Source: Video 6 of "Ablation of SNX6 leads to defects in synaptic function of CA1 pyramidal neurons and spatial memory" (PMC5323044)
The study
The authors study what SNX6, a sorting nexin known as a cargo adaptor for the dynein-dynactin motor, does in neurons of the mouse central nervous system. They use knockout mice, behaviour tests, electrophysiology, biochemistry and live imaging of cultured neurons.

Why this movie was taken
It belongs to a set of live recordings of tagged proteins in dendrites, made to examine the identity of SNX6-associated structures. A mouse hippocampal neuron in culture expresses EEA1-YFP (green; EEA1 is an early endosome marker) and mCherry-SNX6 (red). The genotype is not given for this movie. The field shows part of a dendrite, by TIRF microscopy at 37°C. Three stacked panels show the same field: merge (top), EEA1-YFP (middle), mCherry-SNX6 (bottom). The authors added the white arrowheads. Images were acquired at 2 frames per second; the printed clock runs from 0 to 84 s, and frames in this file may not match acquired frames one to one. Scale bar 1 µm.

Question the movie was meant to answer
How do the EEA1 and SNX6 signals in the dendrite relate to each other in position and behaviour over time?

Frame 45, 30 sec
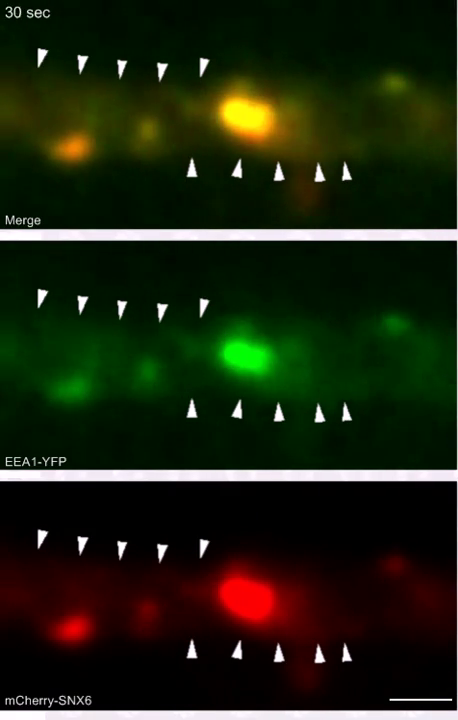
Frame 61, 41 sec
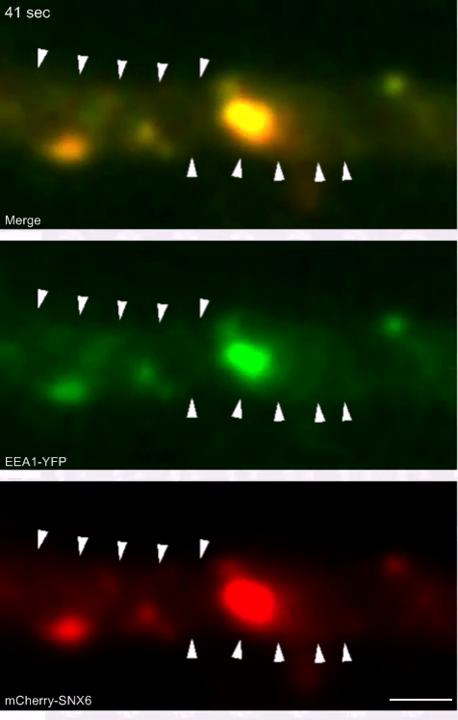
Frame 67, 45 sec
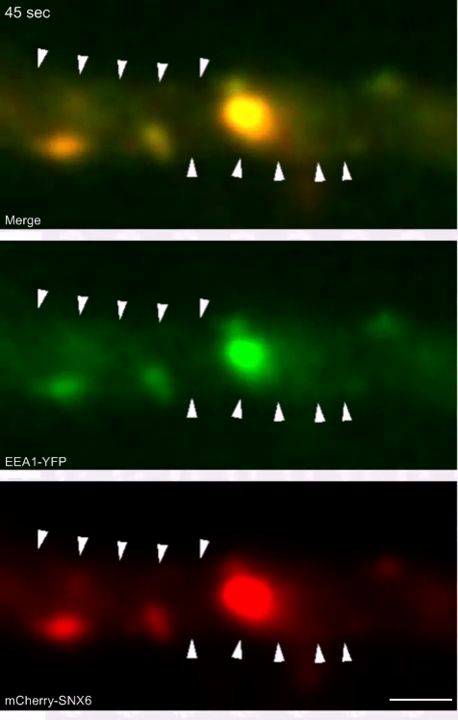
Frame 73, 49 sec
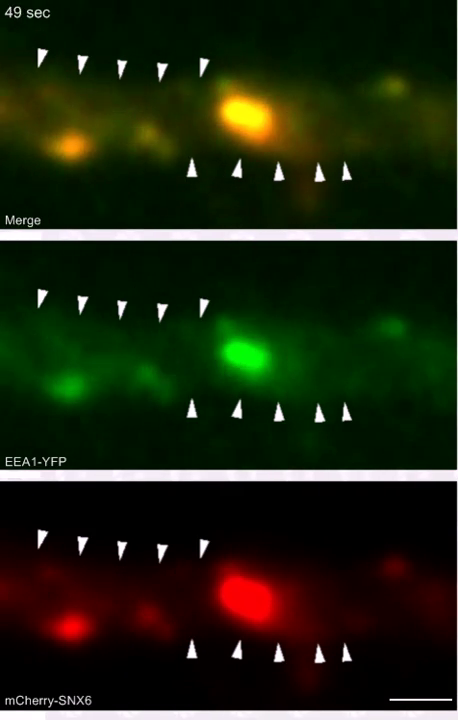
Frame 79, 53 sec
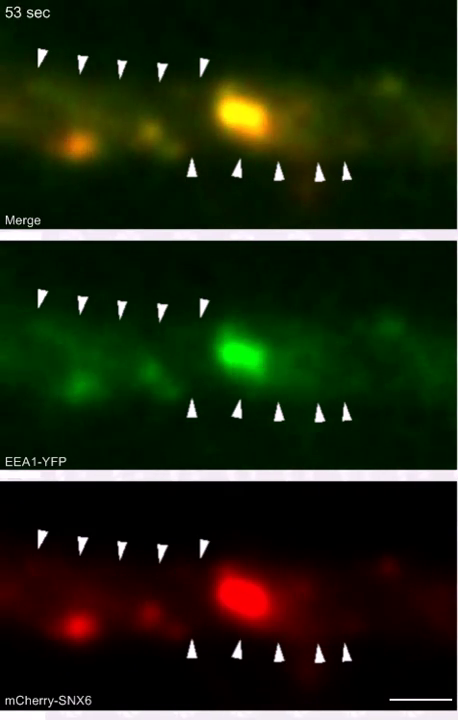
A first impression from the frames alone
Large endosome extends an SNX6 strand that apparently breaks off as a carrier retaining EEA1. Seen in frames: from about 26 s the front tapers into a strand. The strand thins at 31-32 s and leaves a spot that nearly stalls for about 4 s, then moves one way for about 2.4 µm by 52 s, at about 0.12 µm/s on average. Established knowledge: SNX-BAR proteins shape endosomal exit tubules, whereas EEA1 is usually associated with the endosome's vacuolar or fusion domain. A released carrier that keeps detectable EEA1 (clear about 39-47 s) would therefore be a fragment of early endosome rather than a classical EEA1-free sorting carrier. Inference: fission followed by motor capture. A passing vesicle or an unresolved neck could mimic this.

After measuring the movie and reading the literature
Early endosome sheds a moving SNX6- and EEA1-carrying piece
In one dendrite, a large sorting compartment draws out a tip that separates and travels about 2.4 µm while still carrying the early-endosome marker EEA1, much as the same paper already describes for a sister movie.

Scission, motor pulling and a causal role for SNX6 cannot be tested in this movie; it has no cargo label and no perturbation. What can be seen, in one event in one neuron, is a large early endosome, bright for SNX6 and EEA1, putting out a tip that separates and travels away.

The SNX6 track runs without a break from the front of the large endosome to the left of the field. About one real image per second exists, since every third frame is a repeat. The front crept leftward from the start, became a shoulder at 28-30 s and a separate peak at about 32 s, and was clear of the body by about 36 s. No separate spot stood ahead of it earlier. It then covered 2.4 µm in 20 s. Contrary to the first reader it did not stall, but moved at about 0.08 µm/s, then up to 0.18 µm/s.

EEA1 goes with it, weakly. The mean excess along the path is 11.7 units, against at most 0.8 for the same path shifted in time, but 4 of 21 images show little. The green spot is offset from the red and correlates poorly with it, which argues against bleed-through. A red-rich patch elsewhere has nearly as much green per red, so some contribution cannot be excluded.

At release the parent shifted back by about 0.2 µm. This is its largest rightward 5-image shift among 80 windows in all five measures. However, two green measures rank third over 7 images, an earlier leftward shift was about as large, and I chose the window after seeing it. It is a hint of released tension, no more.

Division of an early endosome is the best explanation. The main rival is a vesicle that sat against the saturated endosome, then left. Dynein is not shown: direction relative to the cell body is not given, and SNX6 spots in this paper go both ways.

In context the finding is largely ordinary. The authors' arrowheads mark this run as an EEA1-, SNX6-positive vesicle. Their Video 7 caption describes an EEA1-positive vesicle detaching from a large structure as fission, and my kymograph shows that separation in both channels: 1 of 3 other movies opened. Figures 4 and 6 do not plot this event. EEA1-GFP vesicles dividing are published in HeLa cells (PMC7194439), and fission of retromer-decorated endosomes is established. What is new is only that the Video 6 vesicle is also born from the large endosome, through an SNX6-bright strand.

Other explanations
1. A separate vesicle docked on or hidden behind the saturated parent, then leaving: about 22%. For: glare hides the interior, and nothing before 0 s is recorded; in Video 4 a spot seems to pass a bright structure (not tracked). Against: the front advanced smoothly for about 28 s, and the parent shifted back at release. A docked vesicle tethered to it could do both.
2. Neck never cut, only too thin to see: about 5%. For: valley above background at u32-35. Against: valley is about 31-33 by u36-39 and the spot goes 2.4 µm.
3. EEA1 on the carrier is bleed-through (a separate question from origin): under 15%. For: a red-rich patch below the shaft has G/R 0.38, close to the carrier's lowest segment, 0.41, though that patch may hold EEA1. Against: brightness correlation only 0.31; green nearly absent at u38 with strong red; green spot offset 2-3 px.
4. Noise, drift or compression: rejected.

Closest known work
Nearest: PMC5323044 (opened; source), Video 7: an EEA1-positive carrier leaves a large structure in a dendrite. Same event and conclusion; the second label is Homer1c, not SNX6.
PMC7194439 (opened): live EEA1-GFP in HeLa, EEA1 vesicles undergo fission (Fig 5B, S2 Movie). Same: fission of EEA1 vesicles. Differs: HeLa, no SNX6.
PMC2714578 (opened): retromer-decorated vesicles and tubules undergo fission and fusion; SNX5/6 associate with p150Glued. Differs: not neurons; EEA1 on the carrier not followed in the passages read.
PMC4071412 (opened): review; SNX5/6 recruit dynactin for dynein-dependent tubule elongation and/or scission.
PMC4021352 (opened): motor tension aids scission; its own data are ER-to-Golgi.
PMC9845747 (opened): motor review, less close.
Left as new: only that the Video 6 vesicle itself emerges from the large endosome through an SNX6-bright strand (1 event), with a possible backward shift of the parent.

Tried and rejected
Field drift as cause of the parent's shift: rejected, other objects moved otherwise. Noise: rejected by the time-shifted path. A spot left of the parent before release: none found. A stall: not supported. Lower arrowheads: a separate bright double-positive spot appears on the right side at about u82-83 (red 91.7 and 57.3, green 54.0 and 42.5), not this object; its origin was not established. Repeat in Video 4: not decisive.

